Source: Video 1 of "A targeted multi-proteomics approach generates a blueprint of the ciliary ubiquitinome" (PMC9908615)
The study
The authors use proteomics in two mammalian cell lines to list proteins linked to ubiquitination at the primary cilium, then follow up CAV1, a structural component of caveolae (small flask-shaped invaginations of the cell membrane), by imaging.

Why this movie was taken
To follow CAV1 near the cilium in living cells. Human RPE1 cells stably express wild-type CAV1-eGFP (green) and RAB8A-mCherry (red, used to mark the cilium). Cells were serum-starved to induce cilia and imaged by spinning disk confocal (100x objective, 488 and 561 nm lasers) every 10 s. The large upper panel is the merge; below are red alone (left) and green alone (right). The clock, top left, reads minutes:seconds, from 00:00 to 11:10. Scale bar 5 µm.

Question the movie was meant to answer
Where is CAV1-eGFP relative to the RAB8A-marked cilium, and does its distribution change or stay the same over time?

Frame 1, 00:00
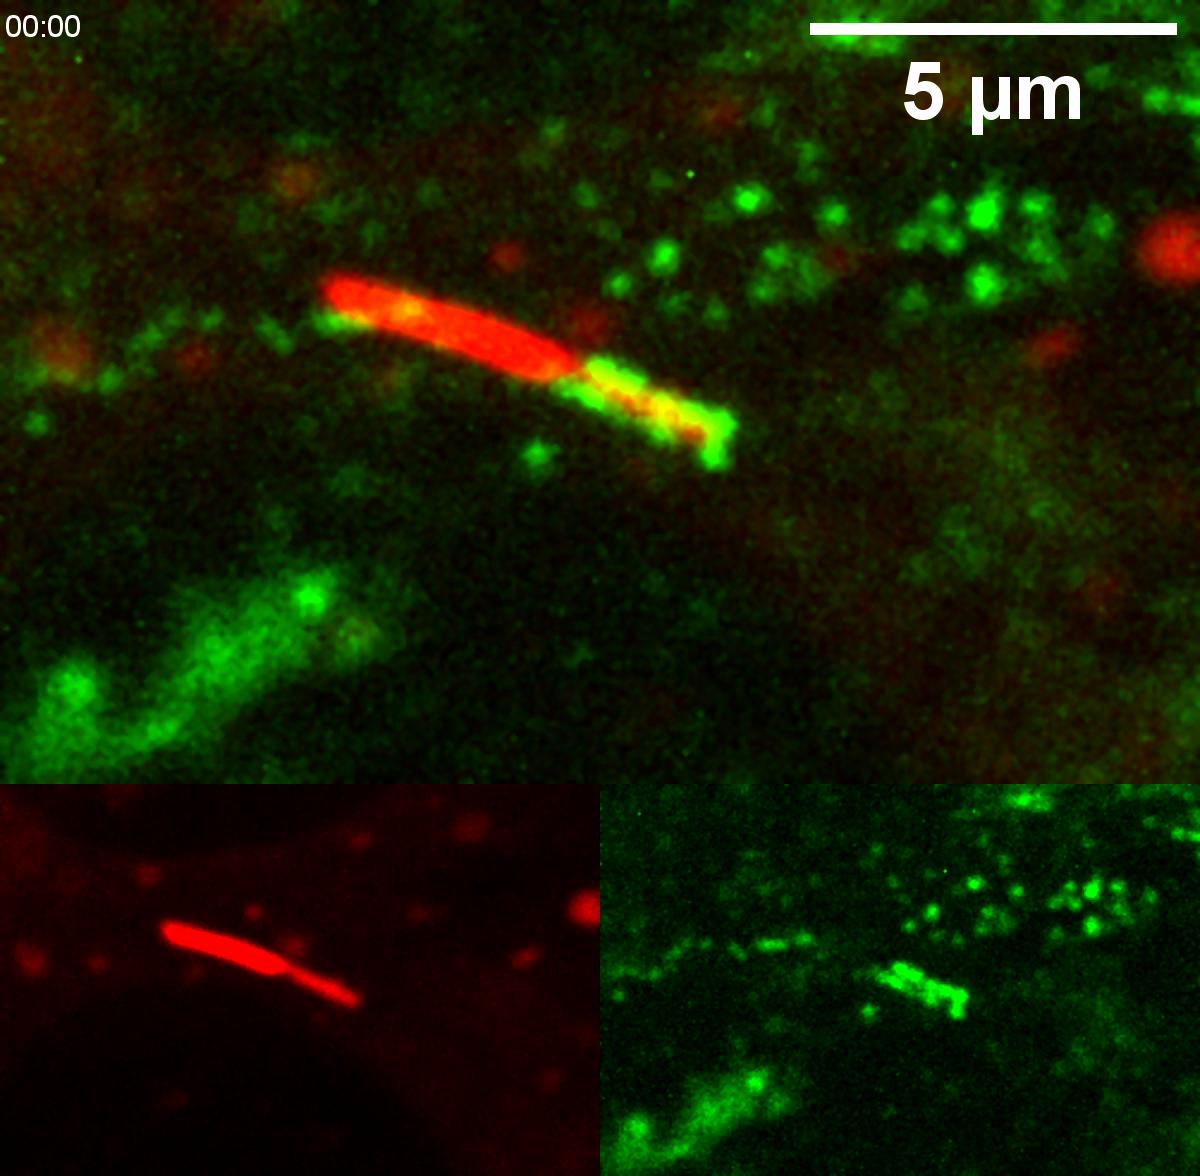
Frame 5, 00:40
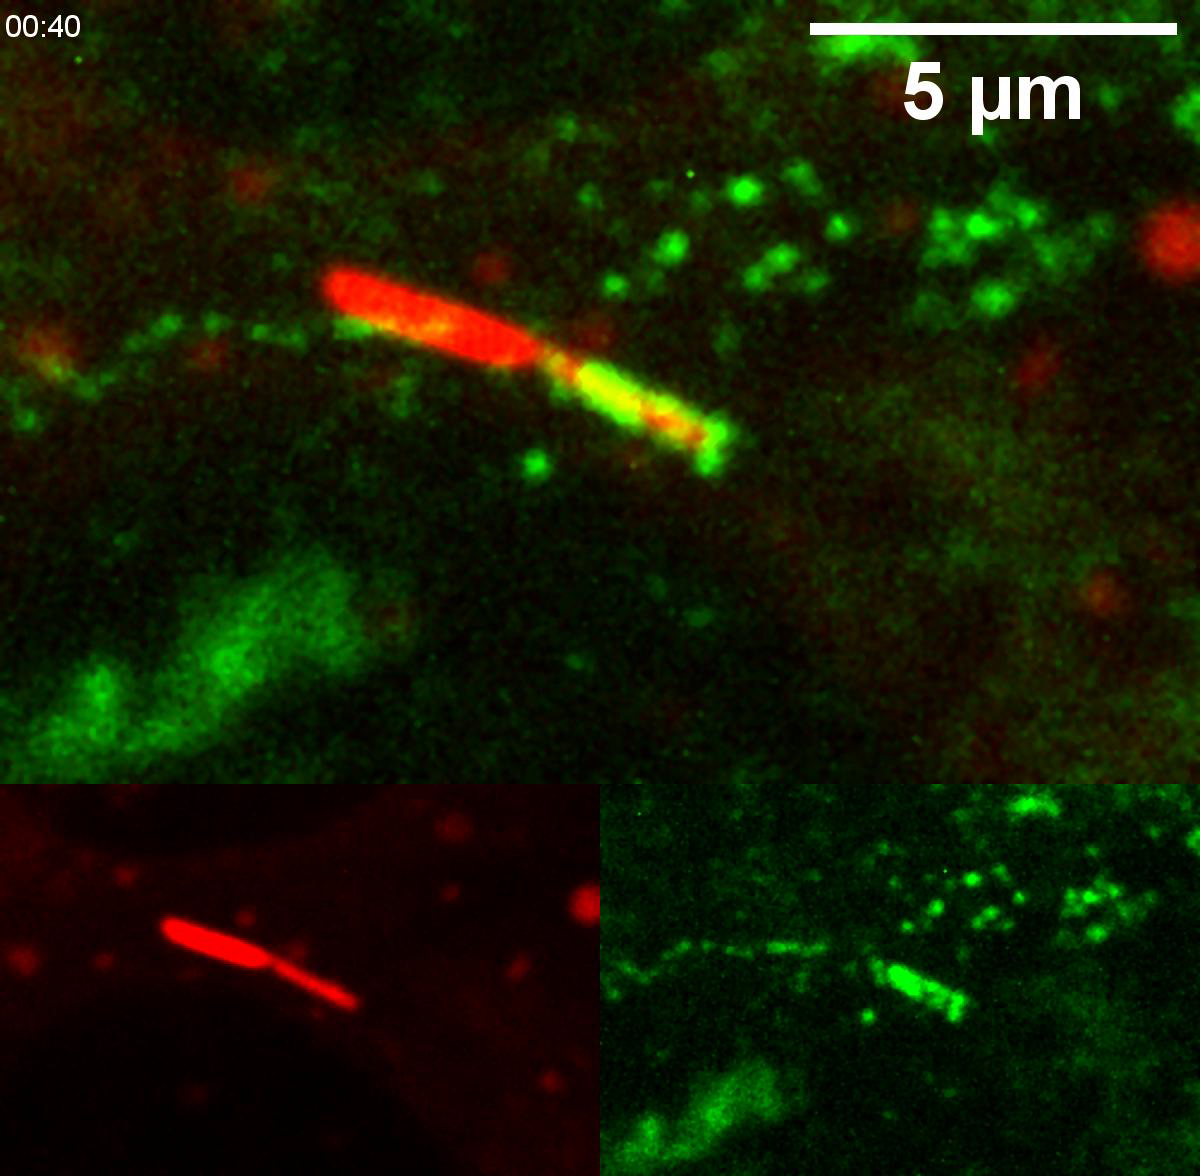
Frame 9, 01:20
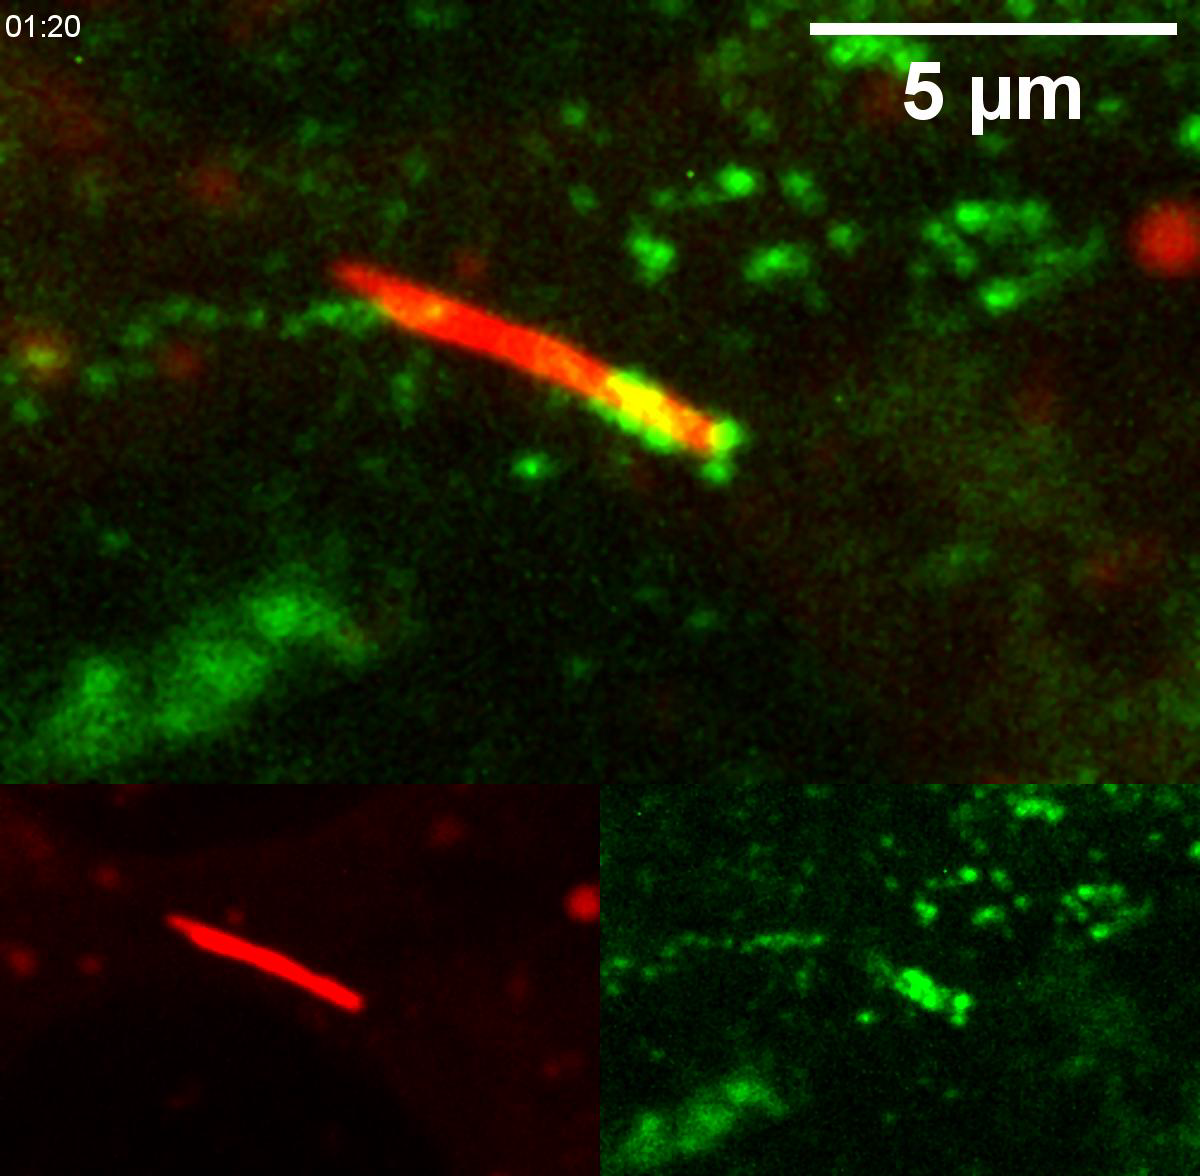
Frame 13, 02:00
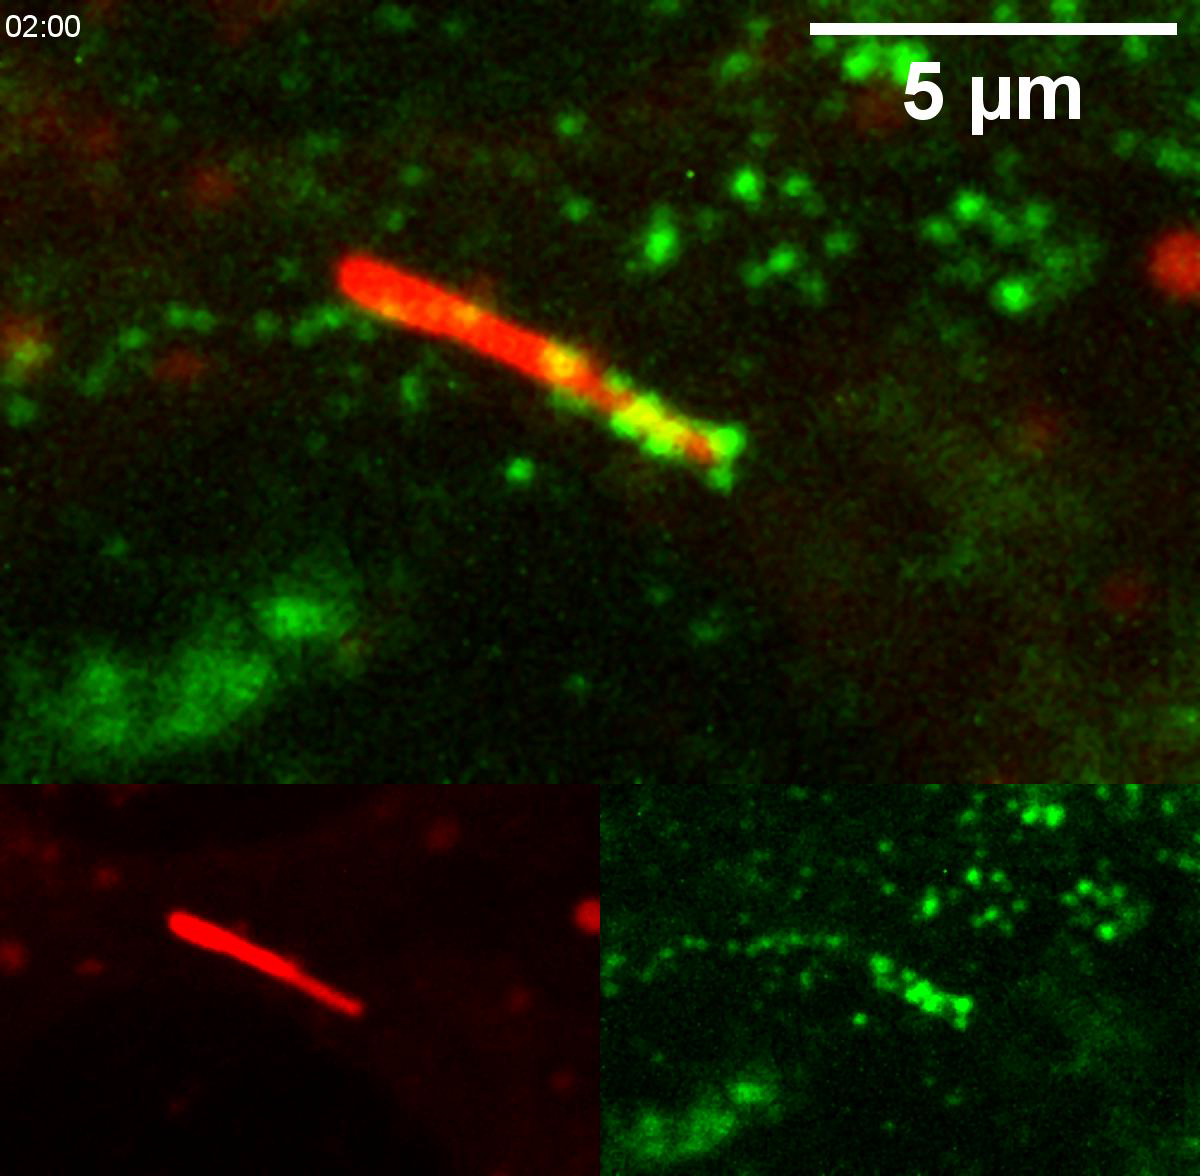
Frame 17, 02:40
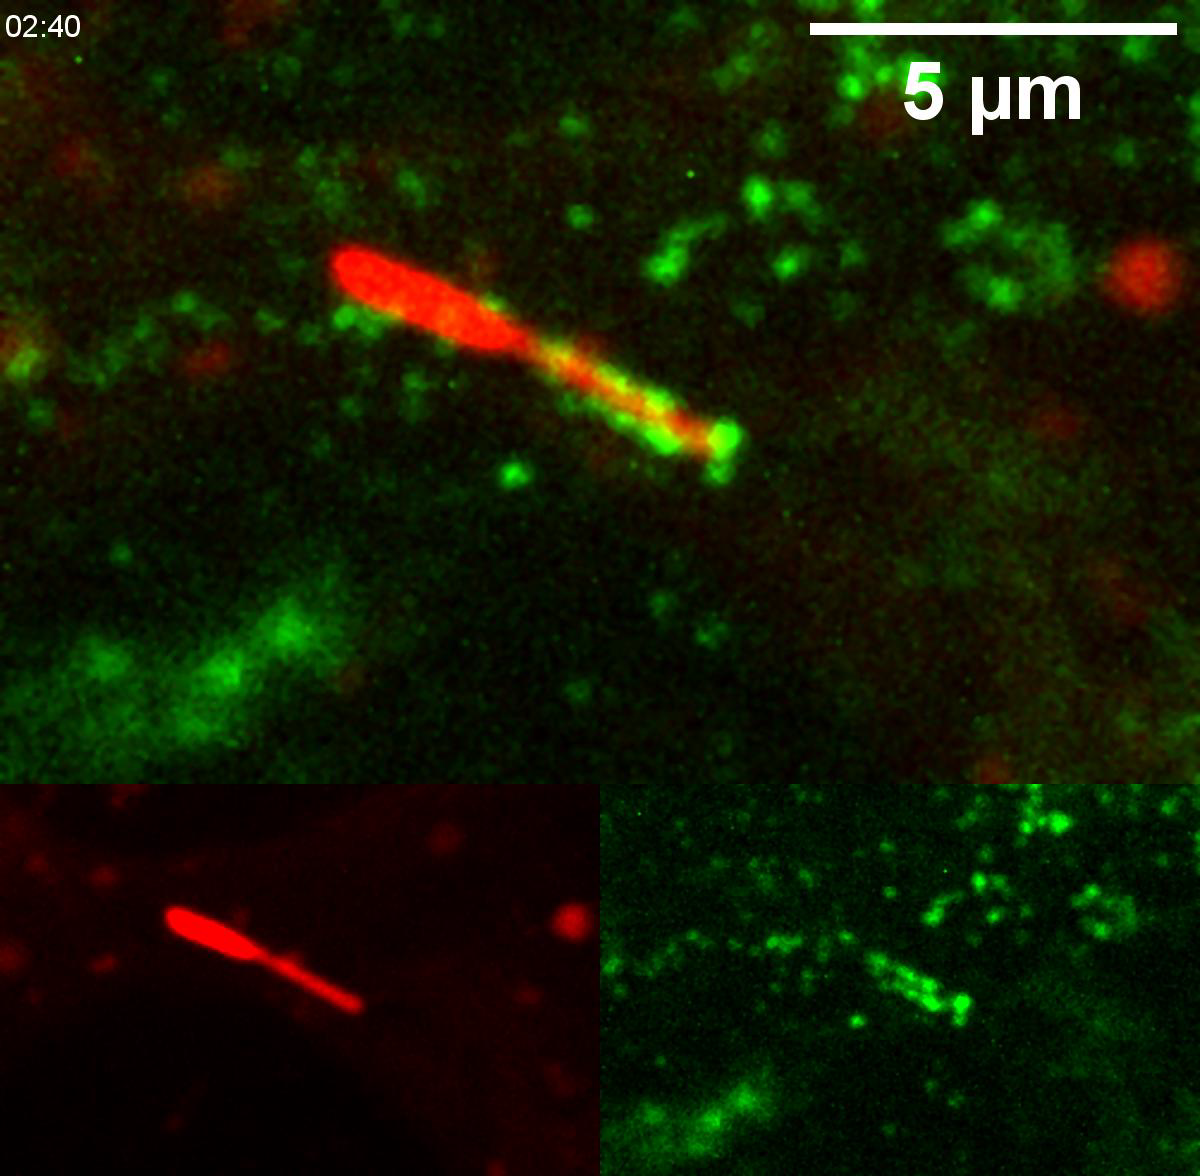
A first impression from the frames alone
A RAB8A-rich bulge shuttles reversibly along a cilium of nearly fixed length. Seen: the wide segment retracts tipward (00:10), spreads toward the sheathed end (by 01:20), returns (02:00), compacts (02:40), rests tipward (about 07:30-09:10), then switches again (09:20, 09:30, 10:10, 10:40). Several switches take one 10 s interval, and both ends hardly move. The 04:10 defocus looks different, because it blurs the whole shaft. Known: primary cilia are usually described as membrane tightly fitted around an axoneme. Inference: the ciliary membrane holds slack or trapped fluid that moves as a unit, driven by tension, pressure or local motor activity. RAB8A overexpression may create the slack.

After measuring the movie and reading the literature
A wide swelling jumps along a primary cilium
In one living human cell, a bright, swollen-looking stretch about half the length of the primary cilium left the tip three times in 11 minutes, each time within 10 seconds, while the cilium kept the same length.

What is missing comes first: only RAB8A marks the cilium, there is no 3D, volume or axoneme channel, and one cilium of three filmed shows the behaviour. Swelling and cause are therefore untested.

What is seen is clear. For most of 11 minutes the outer 40-48% of this cilium is wide and rich in RAB8A, and the inner part, overlapped by CAV1, is thin. Three times the wide stretch leaves the tip, each time between two frames 10 s apart. At 01:20 the base fills for 40 s and then empties in one step. At 09:20 the stretch moves mainly to mid-shaft for a single frame. At 10:10 it leaves again, fills the base at 10:20, and only partly returns. Length stays at 6.15 um (SD 0.05 um).

Focus or tilt is unlikely. A pivot could also make tip and base change oppositely, and green sharpness is only a weak control. But the emptied tip is narrow, 0.36-0.40 um, where true defocus at 04:10 broadens it, and the length is fixed. Summed signal is nearly conserved, though 4-8% lower in the spread state in all three events and not recovered in the third. Over the whole movie, tip and base signals are not significantly anticorrelated.

What moves is less certain. Red is saturated. Flank fits give a 3.5-fold brighter bulge whose FWHM is only 0.05 um larger. A filled-cylinder model makes the bulge about twice an assumed 0.25 um shaft, but a shell with denser label fits about as well. The CAV1 sheath does not widen measurably. A sharp boundary lasting minutes favours geometry over a diffusible patch; that is inference. The shaft is straighter when the bulge is spread, so contact or bending may take part.

Neither Video 2 (ARL13B) nor Video 3 (RAB8A, mutant CAV1) shows it. RAB8A expression is thus not sufficient in every cilium; frequency is unknown.

The text, Figures 8 and 9 and the legends do not report it; Figure S4 could not be shown.

Swellings that move along primary cilia are known: PMC7435257 describes bulbs moving up and down, and a 2015 paper, known here only by title, concerns their movements. What remains new is scale and switch-like behaviour in one overexpressing cell: a new case of a known kind. A membrane dye, a volume marker and an axoneme marker filmed faster in 3D would decide.

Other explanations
1) RAB8A-rich domain moving or forming without geometry change, about 0.20. For: only RAB8A is marked; the shell model with denser label fits equally well. Against: sharp long-lived edge, relocation of the whole domain within 10 s, visible lobes. 2) Tilt or focus change of a constant-width shaft, about 0.07. For: a pivot would also change tip and base in opposite directions; the axis angle jumps 27.6-30.9-27.8 degrees at f56-58; the green-sharpness control is weak (0.33 in f8-12 against 0.30 in defocused f26, but 0.32 in f25 and f28). Against: the emptied tip is narrow, FWHM 0.36-0.40 um in f9, f12, f57 and f63, whereas f26 is broadened; projected length does not change; the angle also jumps at f59-60 (28.4 to 32.1) with no bulge move; both segments have sharp edges. 3) A separate tubule or sheath sliding along the cilium, about 0.06. For: not excluded at this resolution. Against: it stays coaxial and stops at both ends. 4) Bending or outside contact pushing the swelling (a driver, compatible with the best explanation): bulge position correlates with straightness (rho 0.52; frame-to-frame rho 0.27, p 0.035), but frames are not independent and bulge shape biases the curvature fit. 5) Display saturation alone, below 0.02: exaggerates width but cannot relocate it.

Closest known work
Nearest opened: PMC7435257: ciliary bulbs of cultured cells 'moved up and down along the cilium during static conditions' but failed to reach the tip. Same: a membrane swelling moving both ways along a primary cilium. Left as new here: a half-length swelling that sits at the tip, leaves it within 10 s and can return, with near-constant total signal and fixed length, in one cilium. Others: PMC4629161 (opened): bulbs of 80 nm to about 1 um by freeze-fracture without chemical fixation; static. It cites Mohieldin et al. 2015, 'Protein composition and movements of membrane swellings associated with primary cilia' (probably PMC4503369; not available): by title the closest precedent, contents not read, and it may already describe this. PMC8789910 (opened): ciliary swellings after forced PIP2 synthesis, leading to tip fission over hours; no shuttling in passages read. PMC9438925 (opened): review listing tip bulbs and buds. PMC6699714 (opened): no match for bulge words. Ten searches showed no half-cilium reversible redistribution at fixed length.

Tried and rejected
Threshold width as true diameter: rejected because the red display is clipped; flank fits and a clipped-cylinder model used instead. Flank fits failed where a neighbouring red spot touched the shaft (about 35% and 60% positions). First base averaging in a check returned no values; redone in a check. Whole-movie tip/base correlation was not significant (rho -0.13, p 0.31), which does not support a simple tip-base trade over the whole movie; bleaching and a focus step at 03:50-04:20 change levels, and only the step-by-step values show the exchange. Small red panel as an unclipped copy: also saturated. CAV1 sheath widening: not detected. Shared-density shell fits: optimiser stuck in 4 of 6, discarded. The first reader's 00:10 event is a one-step shortening of the bulge's rear edge (width at mid-shaft 53 to 33 px) and 02:40 is the end of a gradual one; neither leaves the tip, so neither is counted. The earlier draft of this report named the frames left out of the length figure wrongly; they are 25-27.

